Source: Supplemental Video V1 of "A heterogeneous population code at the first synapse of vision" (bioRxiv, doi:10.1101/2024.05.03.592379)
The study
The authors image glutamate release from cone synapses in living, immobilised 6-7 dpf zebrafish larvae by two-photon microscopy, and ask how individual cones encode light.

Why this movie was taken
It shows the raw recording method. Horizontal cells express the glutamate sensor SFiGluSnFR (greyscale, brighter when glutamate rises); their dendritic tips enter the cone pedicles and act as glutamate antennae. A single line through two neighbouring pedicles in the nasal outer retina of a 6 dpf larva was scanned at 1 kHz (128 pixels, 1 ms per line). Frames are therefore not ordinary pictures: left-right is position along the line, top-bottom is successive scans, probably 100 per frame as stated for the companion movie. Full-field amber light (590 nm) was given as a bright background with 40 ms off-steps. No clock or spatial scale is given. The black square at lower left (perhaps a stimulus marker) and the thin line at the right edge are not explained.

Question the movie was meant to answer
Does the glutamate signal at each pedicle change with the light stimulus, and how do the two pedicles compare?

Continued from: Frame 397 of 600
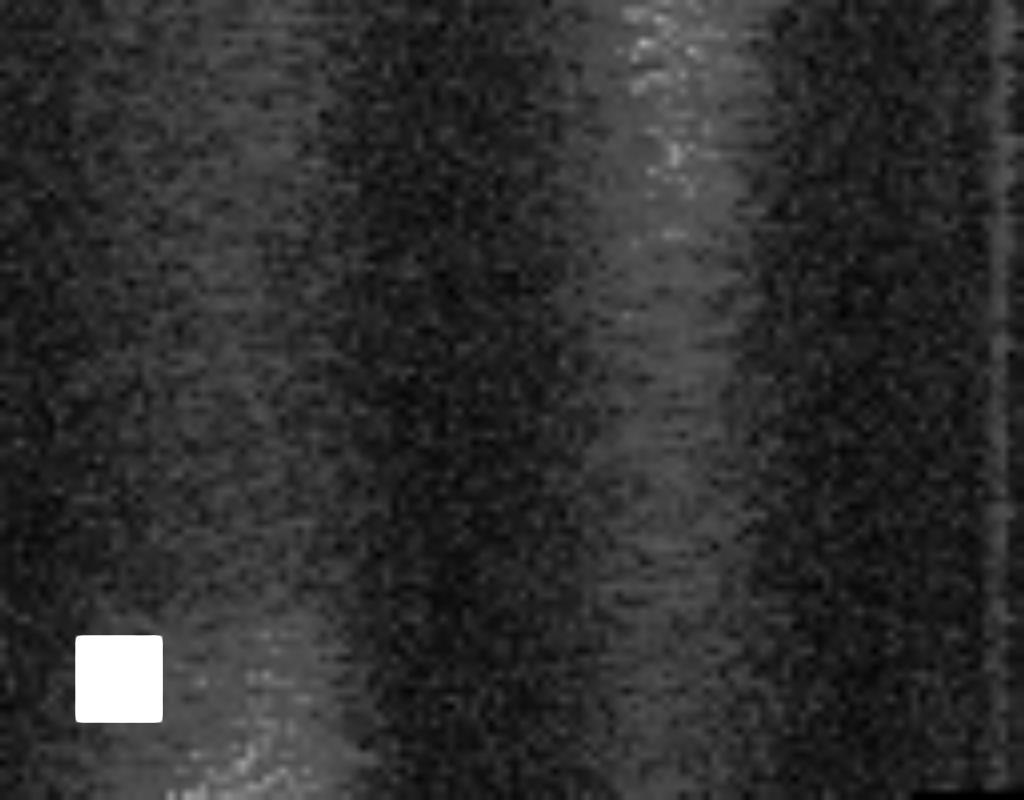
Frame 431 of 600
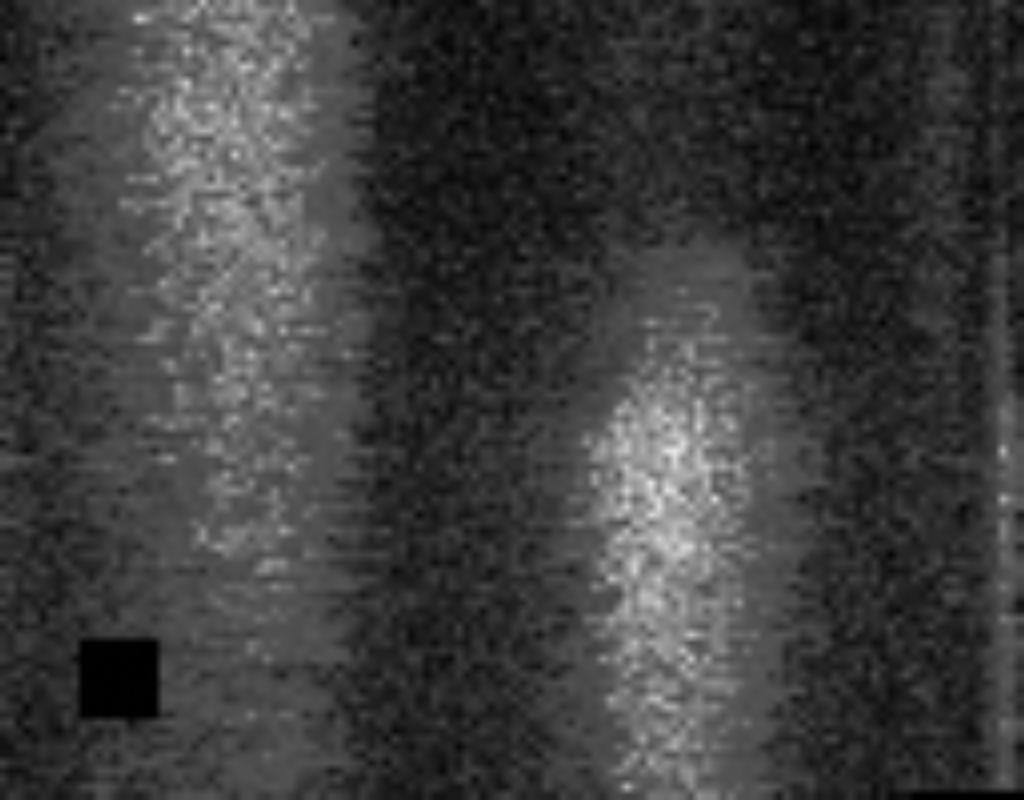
The two cones go through seven more opposed cycles, with the marker black every fifth frame from 401 to 431. The amber-sensitive cone gives a full burst at each step, so its releasable vesicles refill within half a second. Frames 403, 408, 414, 419 and 425 sample the lit part of the cycle: the opponent cone's cleft stays rich in glutamate while its neighbour's stays low, as expected if light holds that cone hyperpolarised. The opponent cone's release sags midway through 425 and rebuilds without a marker change or a partner response, resembling the dip at 384-385. Uneven vesicle supply at its ribbon would fit.

In 431 the neighbour begins releasing about a third of the way down, surges about 19 ms later and peaks some 30 ms after onset if the line count holds. The opponent cone's signal falls mainly after that onset and is reduced, not abolished, by the frame's end, again compatible with horizontal-cell feedback. Bursts as strong as at the start of this interval argue against lasting vesicle depletion or serious bleaching.

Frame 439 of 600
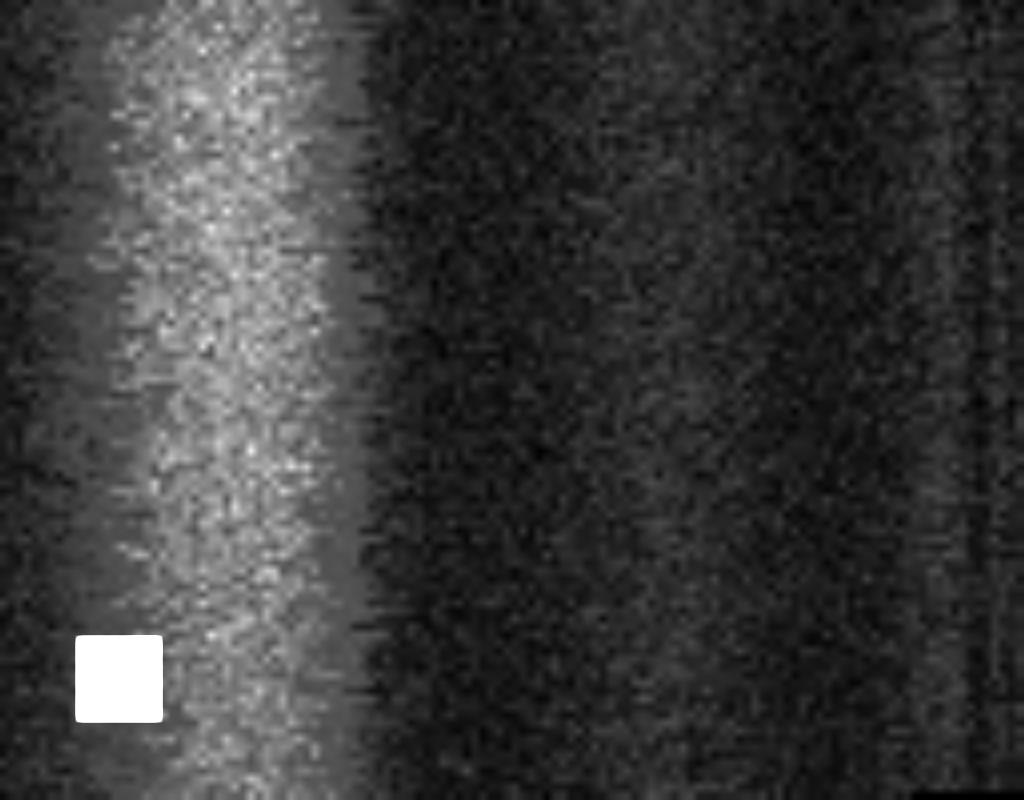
The opponent cone's release wavers on its own schedule while both cones keep following the dark steps. In 438 its glutamate sags from just past mid-frame, losing about a quarter of its signal, and rebuilds within roughly 30 ms if the line count holds; release is strong in 439, all under steady light. This dip comes two frames after a dark step, whereas those at 384-385 and 425 came three to four frames after, so it is probably not a fixed echo of the stimulus. Uneven vesicle fusion at the ribbon, or shifting horizontal-cell inhibition driven by unseen cones, could produce it. Sideways movement is unlikely, because this cone's fluctuations under light do not go with a shift of its band.

The amber-sensitive cone bursts again in 436, slightly more weakly than in 431, and the opponent cone wanes only afterwards. Its recovery in 432 again begins about three-quarters of the way down.

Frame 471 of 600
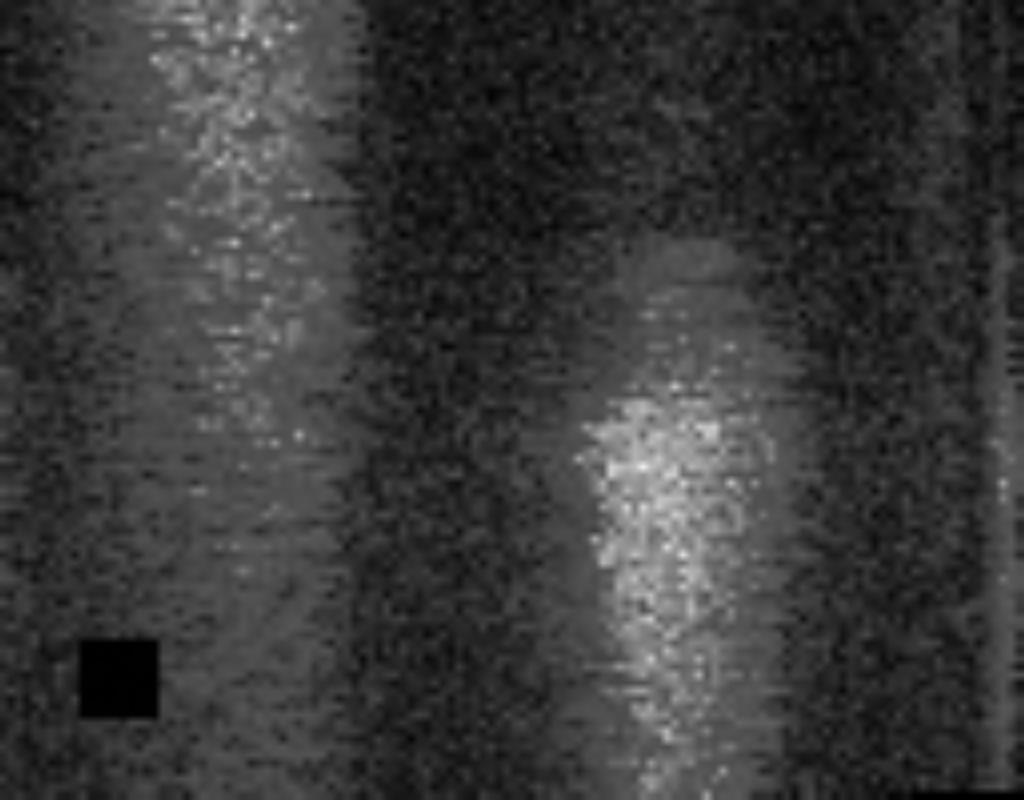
The opponent cone enters two successive dark steps at different levels of release, while its amber-sensitive neighbour bursts on almost the same schedule. In both 466 and 471 the neighbour's glutamate begins rising about 30% of the way down, and its surge follows 17-20 ms later if the line count holds.

The opponent cone fades mainly after that first rise in 466. In 471 it starts weaker and has already begun to dim before the rise, so the first part of that fall cannot be the burst's effect. About 60% of its release signal still remains when the surge comes, however, so most of the decline follows the burst and remains compatible with horizontal-cell feedback, combined with a spontaneous sag in release. An early fall of this kind is the exception: at nearly all steps so far the neighbour's rise comes first.

Between steps the opponent cone stays active, but its level differs at matched phase, stronger in 455 than in 460, so it enters each dark step in a somewhat different release state. The amber-sensitive cone's bursts still show no clear rundown.

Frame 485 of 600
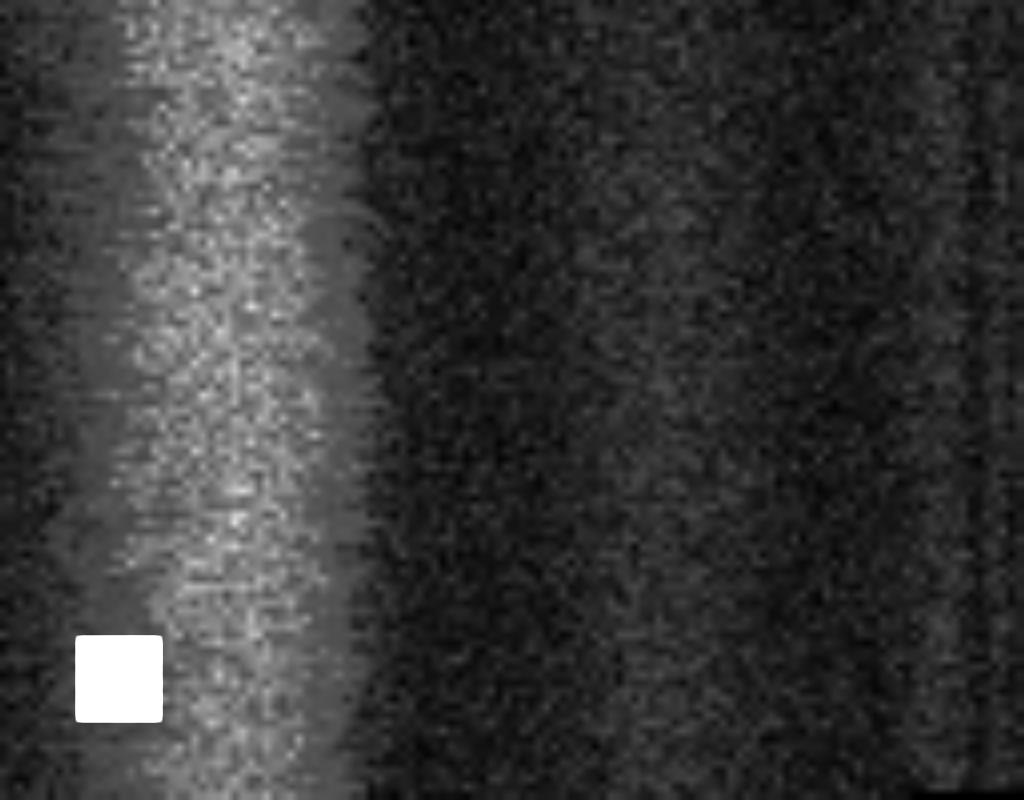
The opponent cone again enters each dark step with a different amount of ongoing release, while its amber-sensitive neighbour answers almost identically. In 476 the neighbour's glutamate starts rising about 30% of the way down and surges some 20 ms later if the line count holds. The opponent cone begins that frame strong and dwindles mainly around and after the surge. The earlier start of its fall in 471 therefore probably reflected a sag in release that happened to come just before the step, with feedback completing the suppression.

In light its release returns but wavers: it sags and rebuilds mid-frame in 473 and briefly in the last third of 478. After the steps in 476 and 481 its pause is long. Half-recovery falls only in the first lines of 478 and about 14 lines into 483, some 10-20 ms later than in 432, so inhibition probably lifted late at both. By 485 release is strong throughout, so further rundown is unsupported. The neighbour stays low, as expected for a cone held hyperpolarised by amber light.

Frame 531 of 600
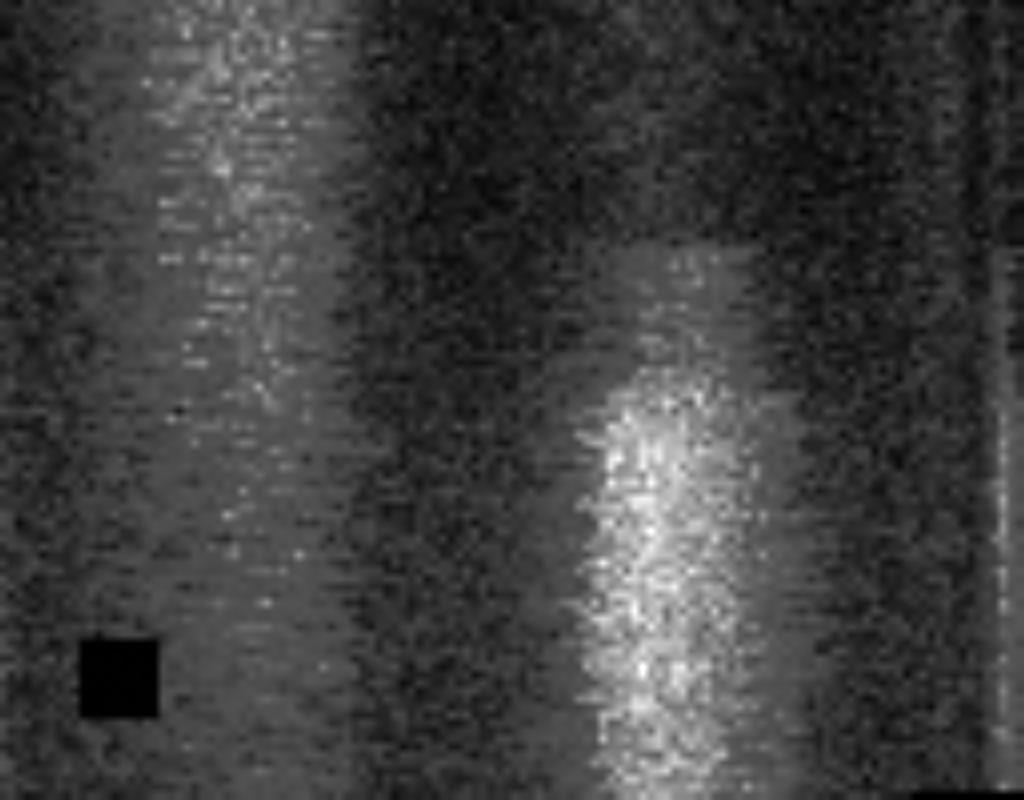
The opponent cone's cleft empties on much the same time course however strongly it was releasing, while its amber-sensitive neighbour stays locked to the step. In both 516 and 531, the neighbour's glutamate steps up about 30% of the way down and surges some 17-20 ms later if the line count holds. That two-stage rise probably means a few vesicles fuse first, before the ribbon's larger pool. The opponent cone enters 516 strong and 531 weaker. In 531 about 70% of its release signal remains when the surge comes, and the signal is half gone only about 83 ms into the frame, no sooner than in 516. A weaker cone thus reaches a low level with less far to fall, without being silenced faster. This fits feedback scaling release down, limited by glutamate clearance and sensor unbinding.

The pause itself has lengthened. From the neighbour's onset to half-recovery it averages about 165 ms over these last steps, against 145 ms over the first twenty. Recovery comes just before or early in the second frame after each step (493, 508, 523), latest but steepest in 523. The larger bursts may keep horizontal cells depolarised for longer. Release in 500 and the burst in 531 remain strong.

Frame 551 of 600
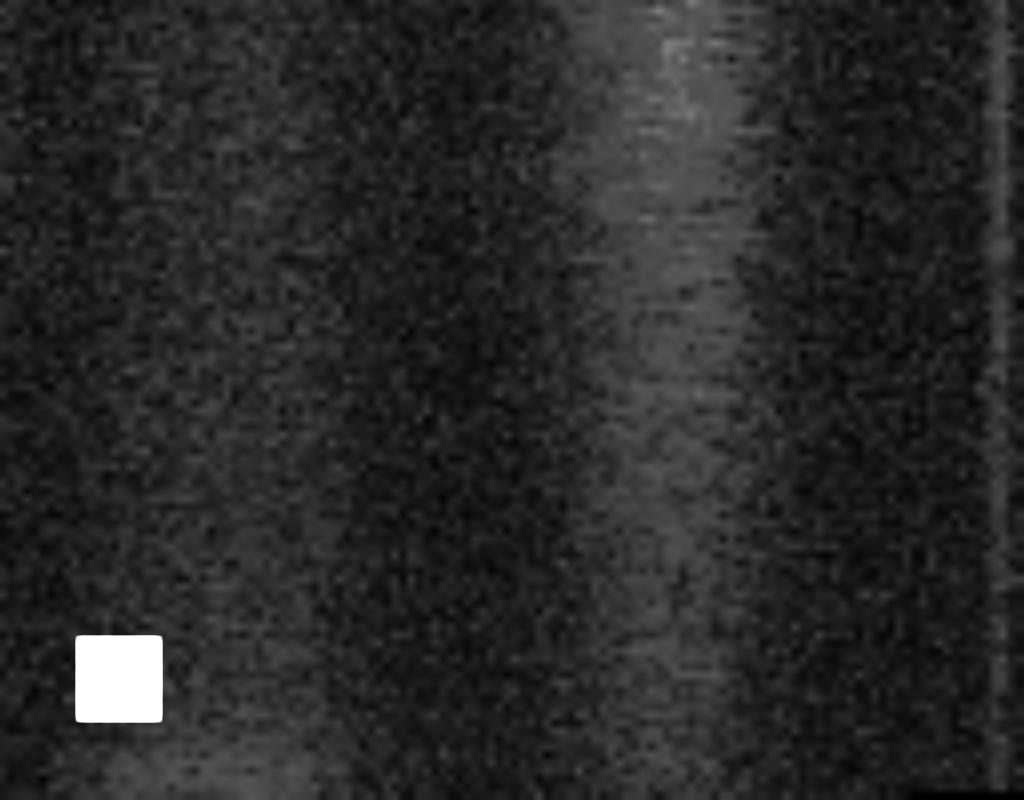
The two cones now show what prolonged darkness does: the amber-sensitive cone releases continuously while the opponent cone stays silent. The marker is black from 531 to 550, even between the expected dark steps, so the flicker has stopped for about 2 s. The neighbour's burst at 531 gives way, with a time constant near 0.2 s, to a weaker, sustained signal that is reached by about 536 and then barely declines. This fits rapid loss of docked vesicles, then slower ribbon resupply, with adaptation possibly contributing. The plateau matches its level in the opening darkness, although its brief bursts have grown since then, so what grew is the transient part of release and not sensor brightness at this terminal. In 534 and 538 its release also sags and rebuilds, so uneven release is not peculiar to the opponent cone.

At 551 the marker is white again. The neighbour's glutamate falls early, half gone after about 60 ms, while the opponent cone begins refilling only in about the last tenth of the frame. That order fits light closing the amber-driven cone first, then horizontal-cell inhibition lifting.

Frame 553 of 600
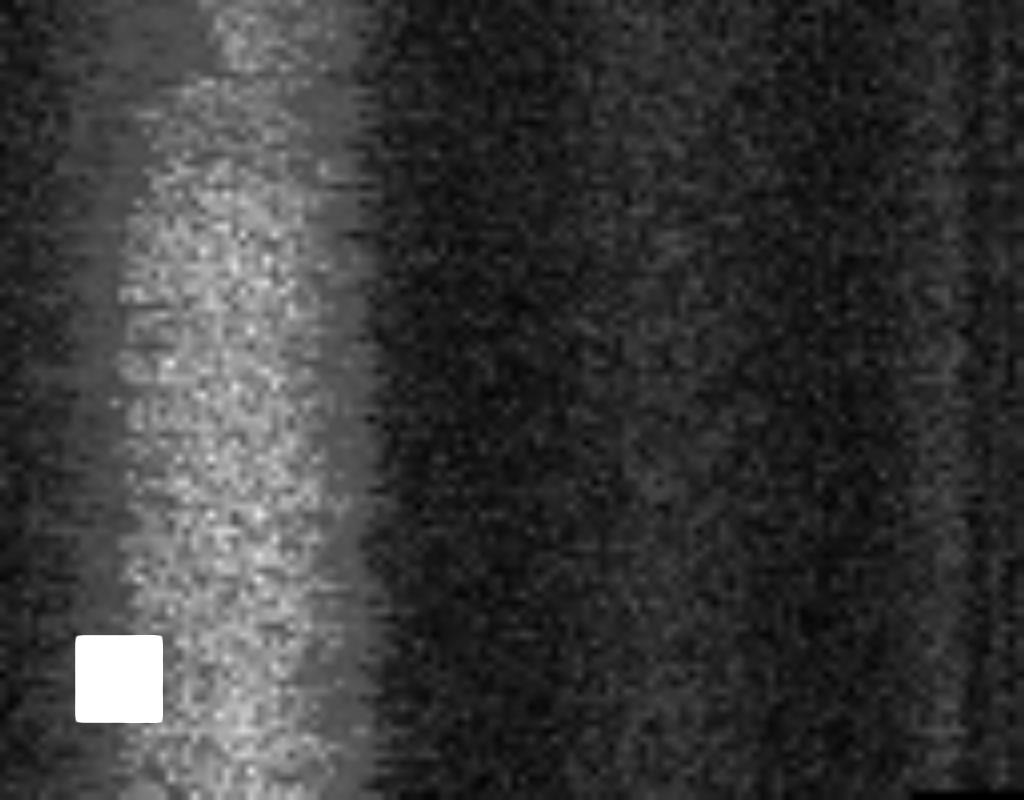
The opponent cone returns to strong release after the long dark period, while light now holds its amber-sensitive neighbour nearly silent. Glutamate at the opponent cone climbs from its start late in 551 through a modest, uneven level in 552 to a strong one about a quarter of the way down 553, roughly 130 ms if the line count holds. It then stays high; display compression may exaggerate the steps in this rise. The neighbour's cleft is already low when 552 opens, so most of the climb follows the end of its release.

A rested ribbon should hold many docked vesicles, yet there is no immediate burst. Gradual lifting of horizontal-cell inhibition therefore explains the ramp better than a vesicle shortage. The full recovery also argues against serious bleaching at this terminal.

A faint band near the scan's far edge brightens alongside the opponent cone. It may come from another opponent terminal, though slight movement is possible.

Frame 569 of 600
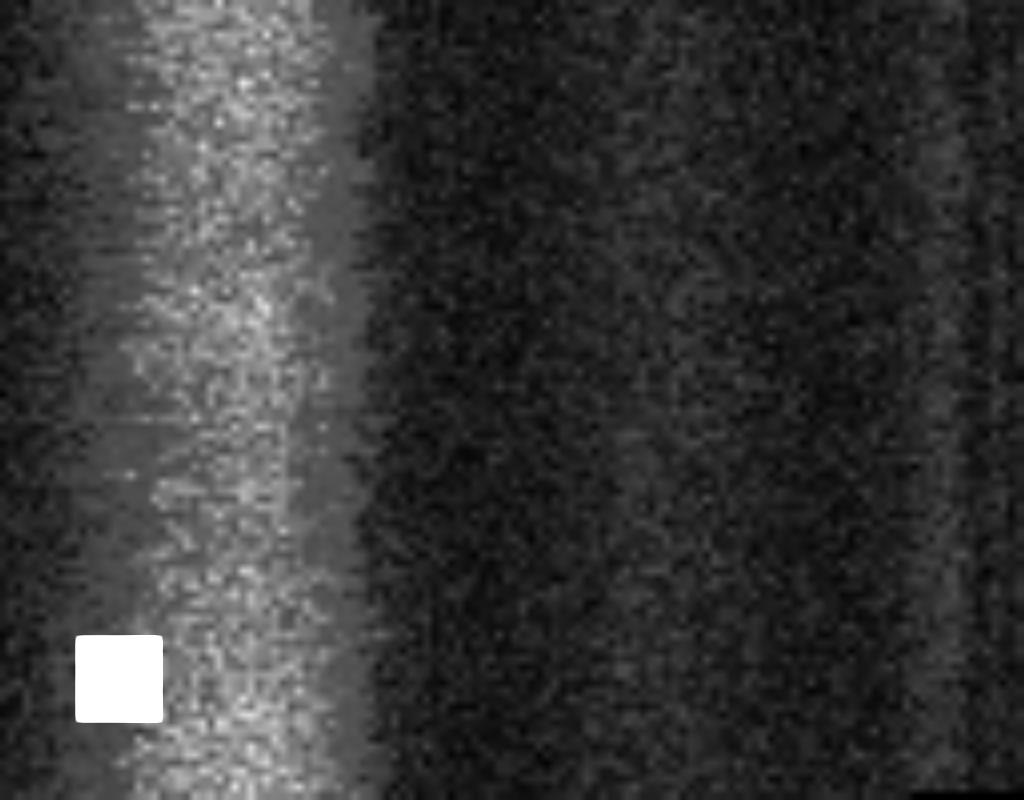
The opponent cone now releases glutamate steadily because the dark steps have apparently stopped and the amber light stays on. Frames 556, 561 and 566 fall where the five-frame cycle predicts darkness, yet the marker is white, the amber-sensitive cone shows no burst and the opponent cone does not pause. Both responses therefore needed the light steps and were not driven by an internal rhythm. With amber-driven cones hyperpolarised, the horizontal cells probably remain hyperpolarised too, leaving the opponent cone's calcium channels free of inhibition.

Its release stays strong in every frame over about 1.6 s, if the line count holds, so ribbon resupply seems to match vesicle use. It still wavers: it eases in 561, and in 569 it sags past mid-frame, then rebuilds. No dark step precedes these dips, and they go with no sideways shift of the band and no change at the neighbour, which favours chance vesicle fusion or fluctuating network feedback over a stimulus echo or sideways movement.

The neighbour shows one small event in 566: its glutamate steps up about 15% of the way down, far below a dark burst, and decays over the rest of the frame. Under steady light this is probably a few vesicles fusing spontaneously, and the opponent cone's release is not suppressed by it.

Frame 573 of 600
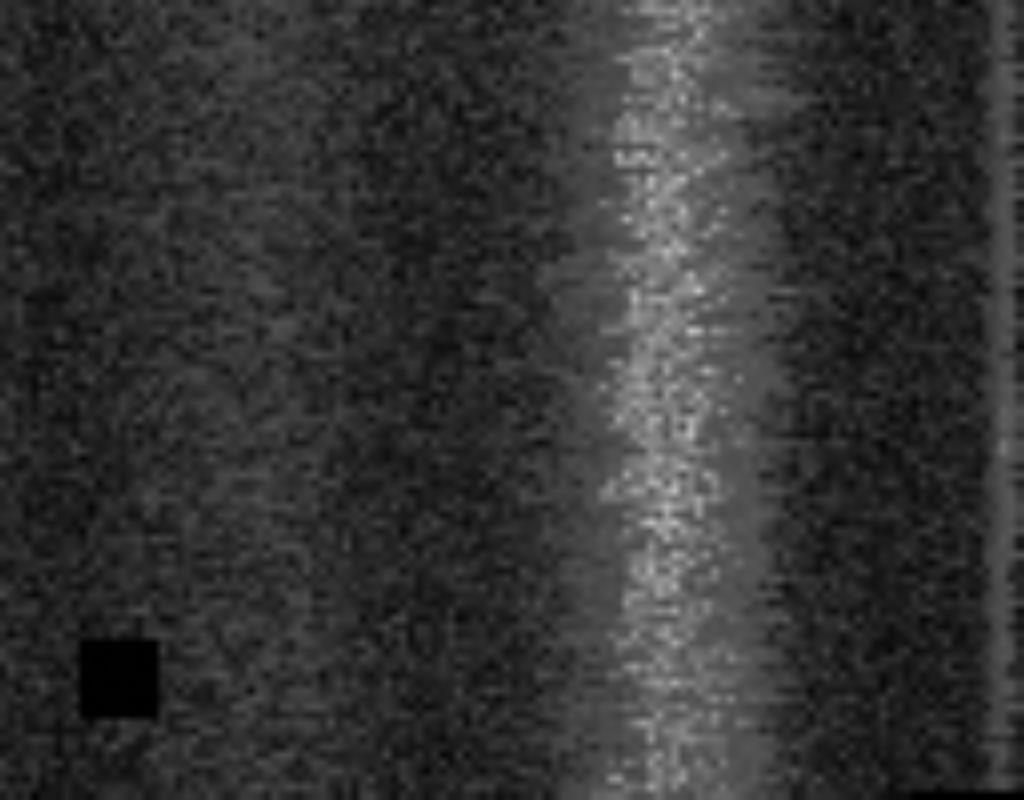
The amber-sensitive cone has entered another dark period, and it shows a burst followed by sustained release. Under steady light in 570 its cleft was nearly empty. When the marker turns black in 571, glutamate starts rising about 30% of the way down and surges some 20 ms later, if the line count holds. Release then persists through 572 and 573, narrowing to a weaker core. After the brief steps the signal drained within the next frame, so returning light, not an exhausted ribbon, probably ended those responses. The slow decline here fits docked vesicles being spent and resupply setting a lower rate, perhaps with adaptation. The burst is about as large as the late flicker bursts and much larger than the one at 41, although both followed 2 s of light, so the growth of the burst has outlasted the flicker.

The opponent cone fades mainly around and after that surge, leaving a faint residue in 572 that sinks further by 573. Continued glutamate from amber-driven cones would keep horizontal cells depolarised and its calcium channels inhibited.

The faint band near the far edge also loses its signal in darkness, without copying the opponent cone's rapid fluctuations, so it may be a separate opponent terminal.

